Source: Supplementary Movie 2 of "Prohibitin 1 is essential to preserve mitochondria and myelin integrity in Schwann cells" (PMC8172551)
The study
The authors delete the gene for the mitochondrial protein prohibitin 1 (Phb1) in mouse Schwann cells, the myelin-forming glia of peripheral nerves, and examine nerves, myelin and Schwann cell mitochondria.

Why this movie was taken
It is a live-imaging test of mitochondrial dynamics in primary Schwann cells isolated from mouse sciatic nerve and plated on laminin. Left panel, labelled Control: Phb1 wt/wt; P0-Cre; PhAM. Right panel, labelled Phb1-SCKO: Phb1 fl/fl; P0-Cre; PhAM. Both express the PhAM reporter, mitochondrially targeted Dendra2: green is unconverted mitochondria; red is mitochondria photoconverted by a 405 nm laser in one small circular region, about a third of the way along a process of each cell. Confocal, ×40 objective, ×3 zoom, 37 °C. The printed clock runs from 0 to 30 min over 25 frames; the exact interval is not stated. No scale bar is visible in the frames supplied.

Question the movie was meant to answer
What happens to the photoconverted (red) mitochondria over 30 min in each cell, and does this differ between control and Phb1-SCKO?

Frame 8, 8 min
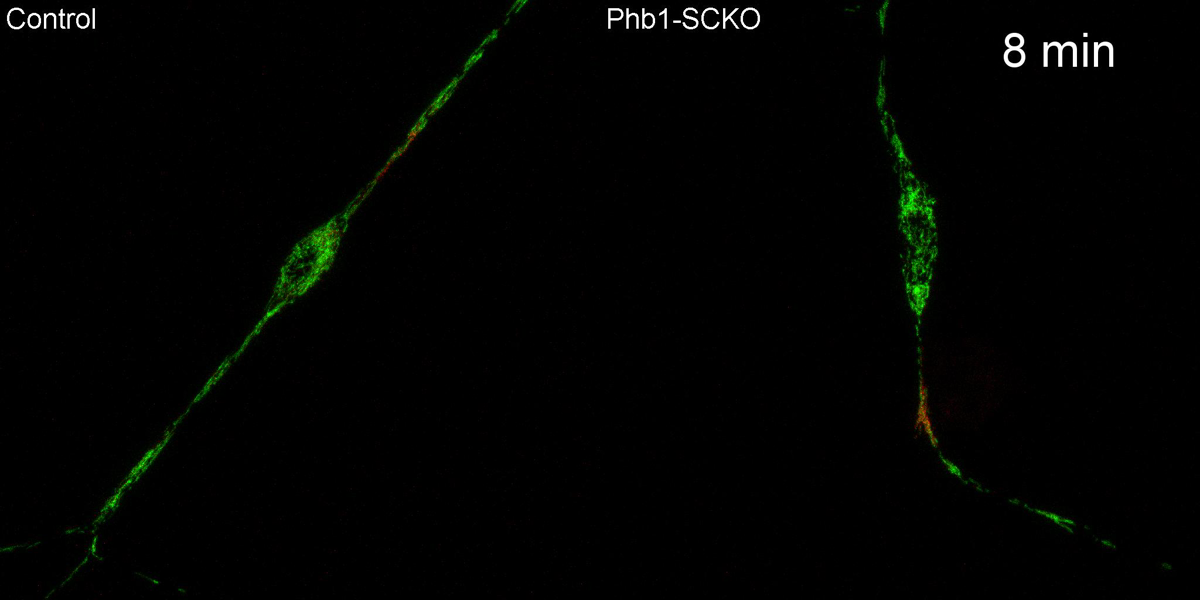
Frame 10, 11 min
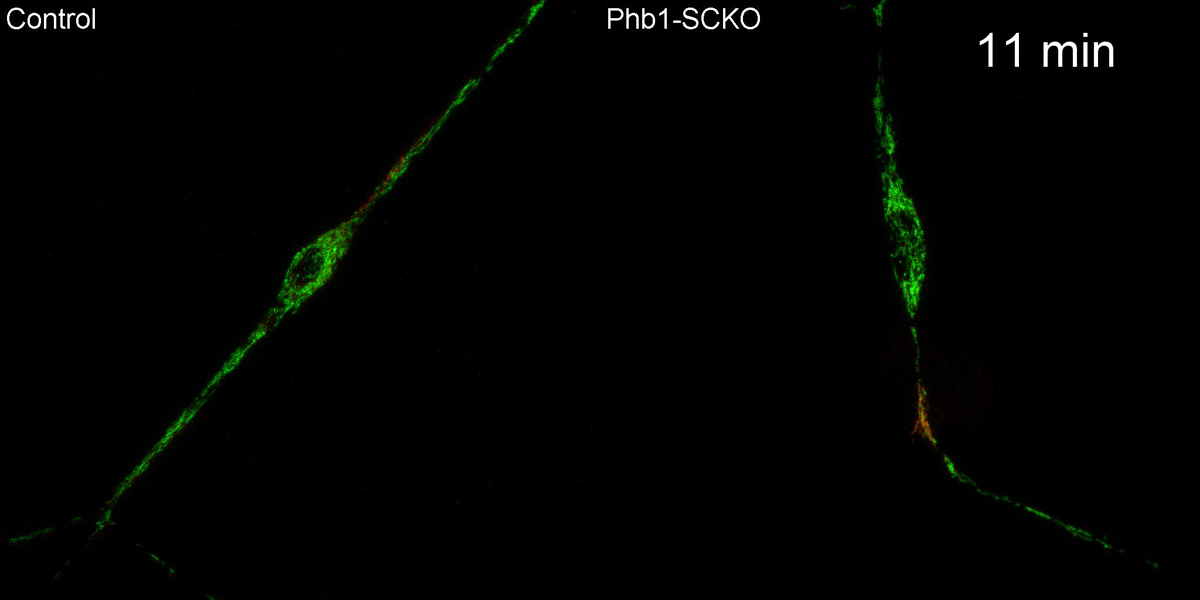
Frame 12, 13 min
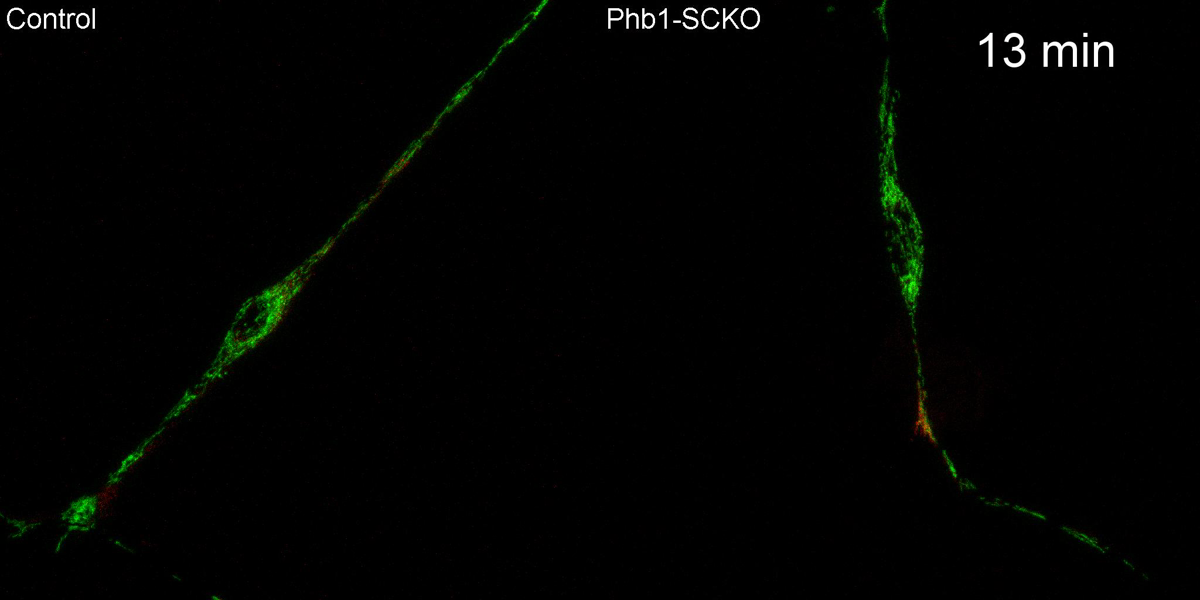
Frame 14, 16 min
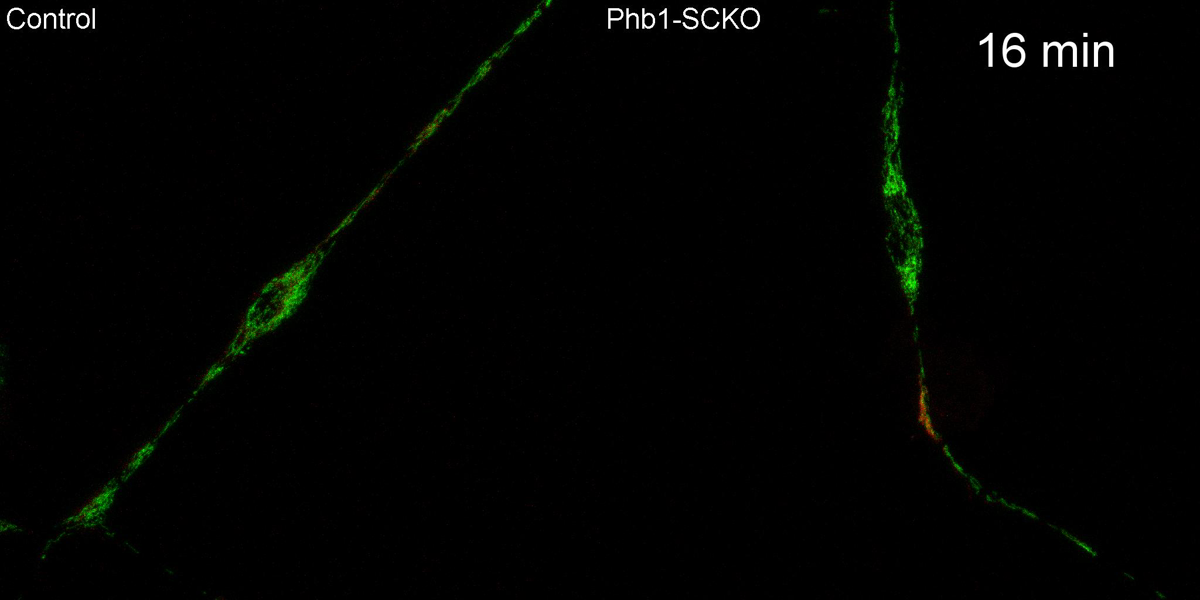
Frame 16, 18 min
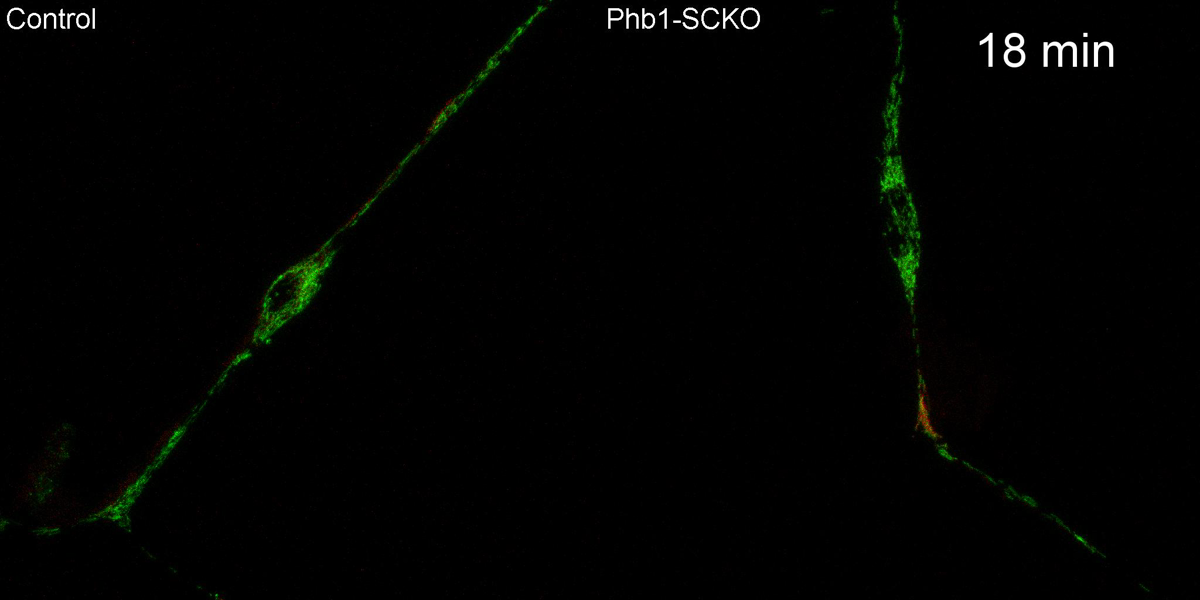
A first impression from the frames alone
Mitochondria pack inward, a mitochondrial swelling runs to the branch, the nucleus leaps after it, then everything recoils. Seen: marked-process mitochondria shift in bulk toward a nearly stationary body at 8-11 min. A swelling appears ahead of the body at 12 min and reaches the branch at 13 min, while the nucleus advances more than half a body length. By 18 min the swelling has opened into a wedge and then a column, and body and branch have slid back. Known: migrating neurons form a dilation before nuclear movement, and cultured Schwann cells pull the body with myosin II. Inference: the swelling may be a contractile or cytoplasmic pulse carrying organelles, and its arrival at the branch without firm adhesion could lead to recoil. If so, a mechanical pulse of the cell, not only motors and fusion, redistributes mitochondria here.

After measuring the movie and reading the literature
One Schwann cell shortens, lurches, slides back
In one of four filmed Schwann cells (a normal control), one long arm shortened by about a fifth within two to three minutes while the nucleus and a clump of mitochondria lurched together toward its tip, and the cell then slid part of the way back; the cause was not tested.

This is one event in 1 of 4 filmed cells. The tests that would settle its cause (membrane, adhesion and myosin markers, blebbistatin, more cells) cannot be run on these movies.

The movement is real. Between about 11 and 15 min the control cell's body is displaced 49 and then 27 px in successive frames, about 16 µm, against a median step of 5 px (scale from Fig. 4b). A bulb of mitochondria appears in the lower process at frame 11, a ball lies at the branch at frame 12, and it opens into a wedge and column. The body then slides back about 10 µm with a time constant near 4 min. The far part of the upper process hardly shifts during the lurch, which excludes stage drift.

The first reader's order does not hold. Green bleed-through makes red a second time sample, scanned before green: the offset between them reverses between the forward move and the recoil. Interleaved, bulb and nucleus start in the same half-frame. The faint red bulb position limits this, and a lead below about 40 s is not excluded. The inward packing is the end of a drift present from frame 2.

The process itself shortens. Body-to-branch distance falls from about 345 to 264 px at frame 11 and is 291 px at frame 20, so about a third of the loss is regained and 16% remains. The tip empties and mitochondria gather mid-process at frames 8-11. Fork positions were read by eye, and merging forks may account for some inward movement.

I infer contraction of the process under tension with pull-back by the stretched rear, at about 60%. Mechanism is untested. Myosin II is plausible because cultured Schwann cells have more of its active form in the leading process and need it for soma movement. The upper process realigns before the lurch, but it swung as far at frames 1-4 without one. An actin wave would be slower, judging from neurites.

The other three cells show at most 9 px steps. The paper shows this cell only at 0 and 30 min and does not describe the event. The nearest paper opened is PMC3522601; oligodendrocyte progenitor swelling and slingshot migration are relatives. What remains new is one finely timed example with mitochondria labelled. The marked pool is broader after the event than just before, but it was as broad at frames 2-3, so no claim is made that the event caused its dispersal or affects the paper's averages.

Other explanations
1. First reader's pulse or swelling that leads the nucleus: about 15%. For: distinct bulb reaching the branch. Against: same half-frame start, convergence at the process, lasting shortening. Not excluded below about 40 s.
2. Release of an attachment (rear, side or off frame) with passive elastic recoil and little new contraction: about 13%. For: upper process realigns at frames 8-10; slingshot precedent. Against: upper process does not follow the body.
3. Actin wave: about 8%. For: swelling runs to the tip. Against: reported 2-3 µm/min in neurites, about 11 µm/min here.
4. Stage, focus, medium flow or contact by the out-of-focus labelled object: about 4%. For: no fiducial; the object is seen from frame 14. Against: unequal, opposite shifts along one cell, and the object appears after the lurch.

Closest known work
Nearest: PMC3522601 (passages opened): cultured Schwann cells, soma pulled by the leading process, active myosin II higher in front, spontaneous reversals and shape changes within 30 min. Same cell type and likely force. Left as new: one example, at 75 s with an organelle marker, of a 2-3 min shortening in which nucleus and a mitochondrial clump move together and partly slide back.
PMC3648797 (passages opened): oligodendrocyte progenitors swell about 15% at the soma front before fast displacement. Same: glial jump with swelling. Differs: measured volume at the soma; here a mid-process mitochondrial clump, simultaneous.
PMC6414652 (passages opened): slingshot migration by adhesion failure and matrix recoil; different cells, fibrous matrix.
PMC4805541 (passages opened): actin waves at 2-3 µm/min; slower.
PMC4289176, PMC5498622, PMC11790904: search openings only.

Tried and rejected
Thresholded body centroid for the Movie 2 knockout jumped between body and converted pool; a boxed version was unstable and the script crashed; replaced by template matching. Strip correlations with r below about 0.7 or shifts near ±90 px ignored. Red at the branch at frame 12 as delivered converted mitochondria: rejected as scan-order offset. Bleed measured at 0.07-0.10 in unconverted process, so the 0.2 used in a check over-subtracts; with 0.1 the spread is 26-34 px at frames 6-13 and 41-51 after, but 58-63 at frames 2-3. My earlier statement that the shortening was almost wholly retained is withdrawn.

